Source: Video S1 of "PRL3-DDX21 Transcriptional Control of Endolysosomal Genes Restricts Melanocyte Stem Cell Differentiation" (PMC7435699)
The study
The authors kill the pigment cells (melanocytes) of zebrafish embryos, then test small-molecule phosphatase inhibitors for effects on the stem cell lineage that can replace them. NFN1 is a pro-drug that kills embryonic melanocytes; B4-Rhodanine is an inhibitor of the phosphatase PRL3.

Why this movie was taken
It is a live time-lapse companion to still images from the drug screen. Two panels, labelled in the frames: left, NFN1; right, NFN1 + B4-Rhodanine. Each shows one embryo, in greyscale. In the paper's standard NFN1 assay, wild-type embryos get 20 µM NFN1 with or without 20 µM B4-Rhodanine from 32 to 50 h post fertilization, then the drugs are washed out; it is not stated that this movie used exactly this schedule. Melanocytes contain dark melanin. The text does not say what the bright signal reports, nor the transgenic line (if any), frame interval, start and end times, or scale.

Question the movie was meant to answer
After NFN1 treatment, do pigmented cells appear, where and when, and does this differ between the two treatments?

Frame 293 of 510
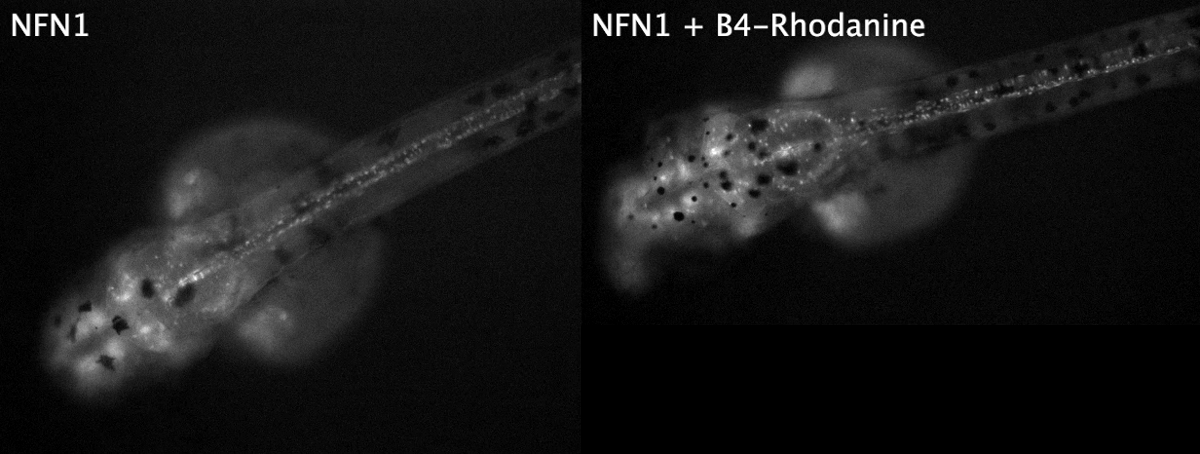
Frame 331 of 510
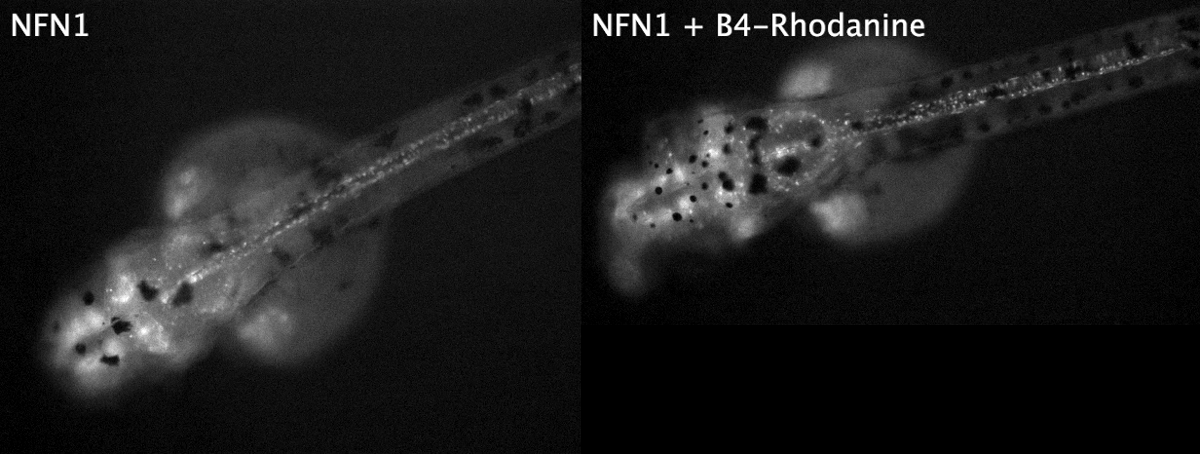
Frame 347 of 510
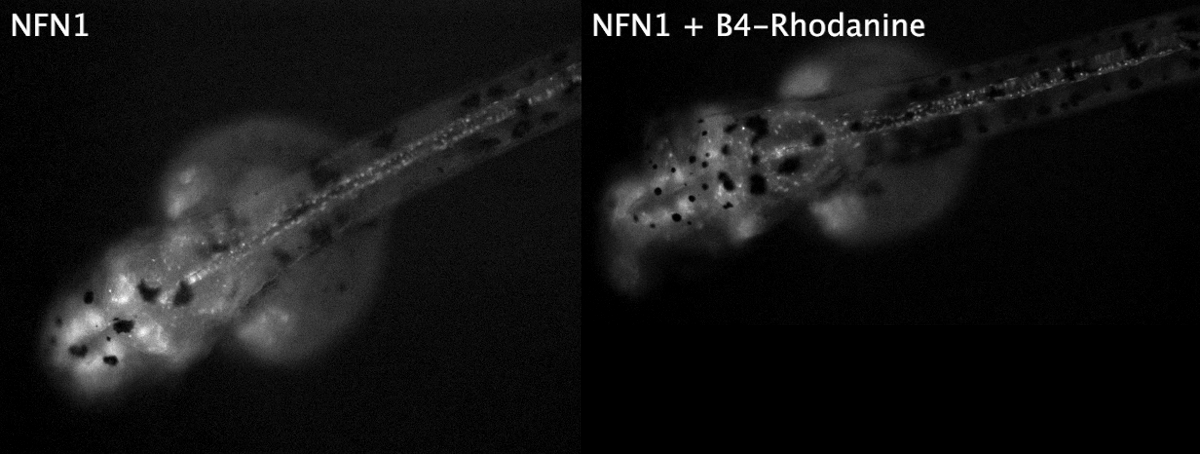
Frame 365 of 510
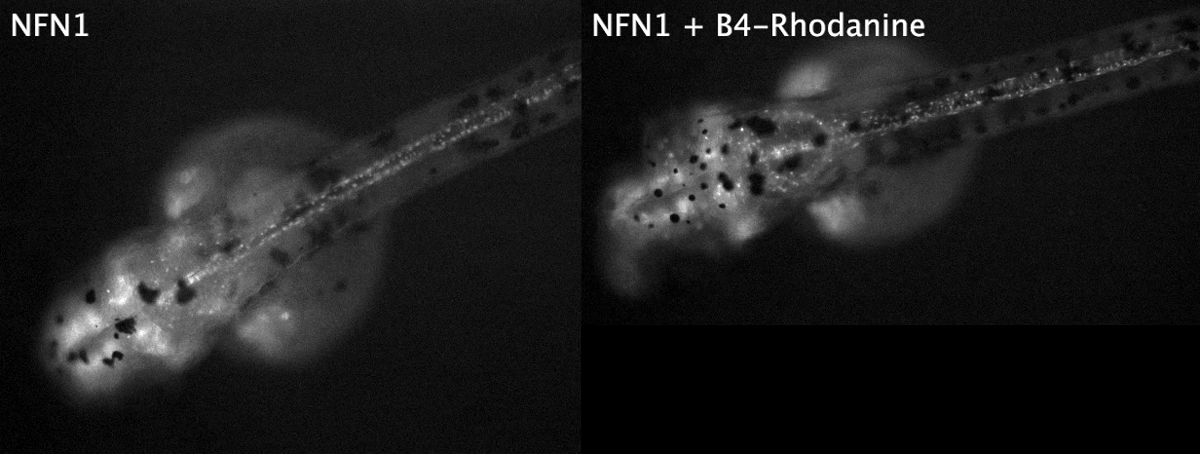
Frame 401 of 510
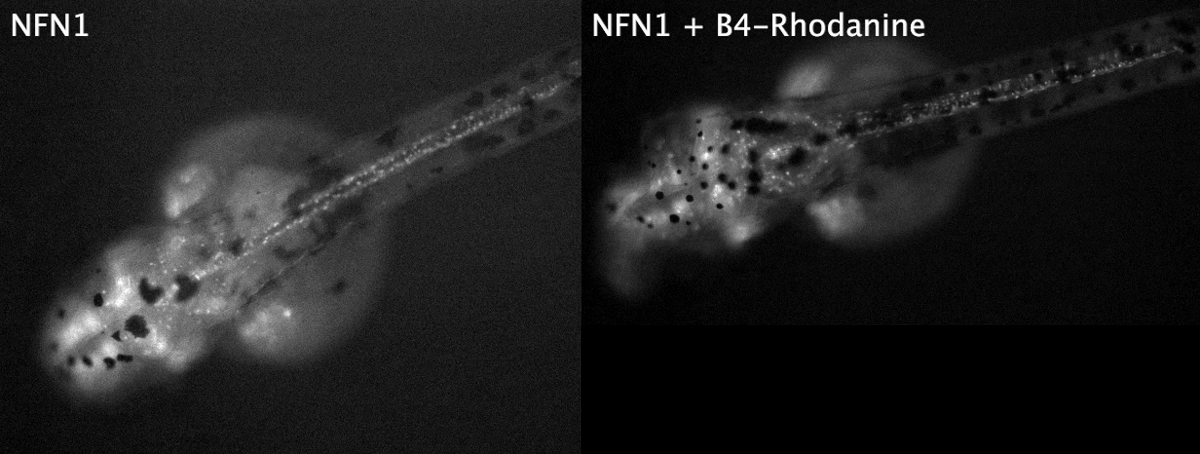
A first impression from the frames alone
A file of melanocytes builds on the anterior dorsal midline only with B4-Rhodanine. Seen: one small dark cell appears on the midline behind the hindbrain. More marks then darken behind it, and a nearly unbroken file stands by about frame 437. NFN1 pigments the flanks instead and its anterior midline stays almost clear. Known: wild type has a dorsal melanocyte stripe (PMC2699538). Inference: the difference lies in where replacement cells settle or mature, as well as in how many there are. That could reflect extra precursors near the midline, earlier differentiation or altered guidance. Caveats: one embryo per treatment, and body roll could move pigment relative to the rows.

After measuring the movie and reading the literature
Denser midline pigment file in B4-Rhodanine-treated fish embryo
After pigment-cell killing, one zebrafish embryo given a PRL3 inhibitor built a row of dark spots along the anterior midline (6 marks, against 3 fainter or off-centre ones in one embryo without it), which may be no more than the known rise in cell number.

The spatial claim lacks its main tests: replicate embryos matched for total regenerated cells, and labelled precursors traced to the midline. Neither can be run here, since there is one embryo per treatment and no other movie. What could be tested, midline against flank share, did not separate the two (Fisher p 0.14-1.0 over six settings).

The file itself is real. In the B4-Rhodanine embryo a spot appears between the bright rows behind the hindbrain at frames 262-283, others darken behind it, and a nearly continuous file stands by about frame 440. Dark marks occupy 59% of the anterior midline at frame 509, against 31% in NFN1. Roll does not explain it: the rows stay 4-5 px from body centre from frame 121.

The contrast is weaker than first written. Within 12 px of the anterior midline I find 6 marks with B4-Rhodanine and 3 with NFN1, one of the latter detected before any in the other embryo, though fainter. NFN1 does not pigment flanks instead: B4-Rhodanine flanks hold more components in 5 of 6 settings and one fewer in the sixth. At the strictest threshold half the components are midline in both embryos. The strongest evidence for a midline bias is the midline at 100-340 px, 30% occupied with the drug and 0% without at threshold 0.55.

Pigment appears first in posterior midline positions, from about frame 90-150, then anteriorly. Anterior marks mostly appear within 6 px of the midline and follow the tissue to within about one cell width. So melanin appears at or near the midline. Whether unpigmented precursors travelled there first is untested, as are depth and the mechanism.

The paper already holds the main point: more dorsal melanocytes, counted over head and trunk, and more melanoblasts. Stills show denser dorsal trunk pigment after PRL3 inhibition or loss, while Figure 6E shows that regenerating wild types can also have midline-region cells. The supplement says many more melanocytes emerge with B4-Rhodanine, with first cells at similar times. Wild-type dorsal stripe melanocytes return after ablation (PMC2699538). Head components were also higher, 22 v 12 and 18 v 9.

A general increase filling the normal dorsal stripe is therefore enough. What remains new is a description of order and timing in one embryo. The test that would change this is separate midline, flank and head counts in many embryos at matched total numbers. An equal midline share would end the placement idea.

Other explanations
1. Placement bias, midline favoured beyond the general rise. For: 9 v 2 midline against 16 v 10 flank at threshold 0.55, frame 509. Against: 10/10 v 3/3 at 0.45, p 0.14-1.0 throughout, one embryo each; 3 NFN1 anterior marks within 12 px. About 10%.
2. Embryo-to-embryo difference in stage or vigour. For: one embryo each; trunk marks start earlier with B4-Rhodanine. Against: the supplement says first cells emerge at similar times, and replicated counts show a drug effect. About 10%.
3. Roll, focus or brightness. Against: the row centre stays 4-5 px from body centre throughout, marks persist and follow the rows roughly. Focus may hide faint NFN1 midline marks, which look blurred and possibly deep. About 2% for the file, more for the size of the difference.
4. Surviving embryonic melanocytes. None is visible there at frame 1; unpigmented survivors cannot be excluded. Low.

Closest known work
Nearest: PMC7435699 (source, opened in passages and figures): same drug, same assay, more dorsal melanocytes. Left as new: only the order and timing of the midline marks in 1 embryo.
PMC2699538 (opened, passages): dorsal stripe normally about two melanocytes wide; dorsal stripe melanocytes recover to 91% by 7 days after MoTP; no PRL3.
PMC9188749 (opened, passages): regenerating melanoblasts move dorsally from the niche, and dorsal stripe epithelial melanoblasts are seen separately; Aldh2, not PRL3.
PMC3116864 (opened, passages): 70.9% of clones are bilateral, so precursors can cross the midline; no PRL3.
PMC10139689 (opened, passages): direct differentiation of adult progenitors; other stage, no midline result.
PMC3871671 (search abstract only): PTP4A3 needed for Xenopus cranial neural crest migration; a lead only.

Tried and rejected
First straightening put the midline badly at frame 1; refitted. Frame 1-16 flank area is trunk edge, not pigment. My earlier claim of strict in-place darkening rested on one anterior mark of five tracked; a new test of the anterior marks weakened it to 'at or near the midline'. My earlier claim that B4-Rhodanine flanks always hold as many marks fails in 1 of 6 settings. 'Only' and 'flanks instead' rejected. Component counts vary with threshold, so all six are given.

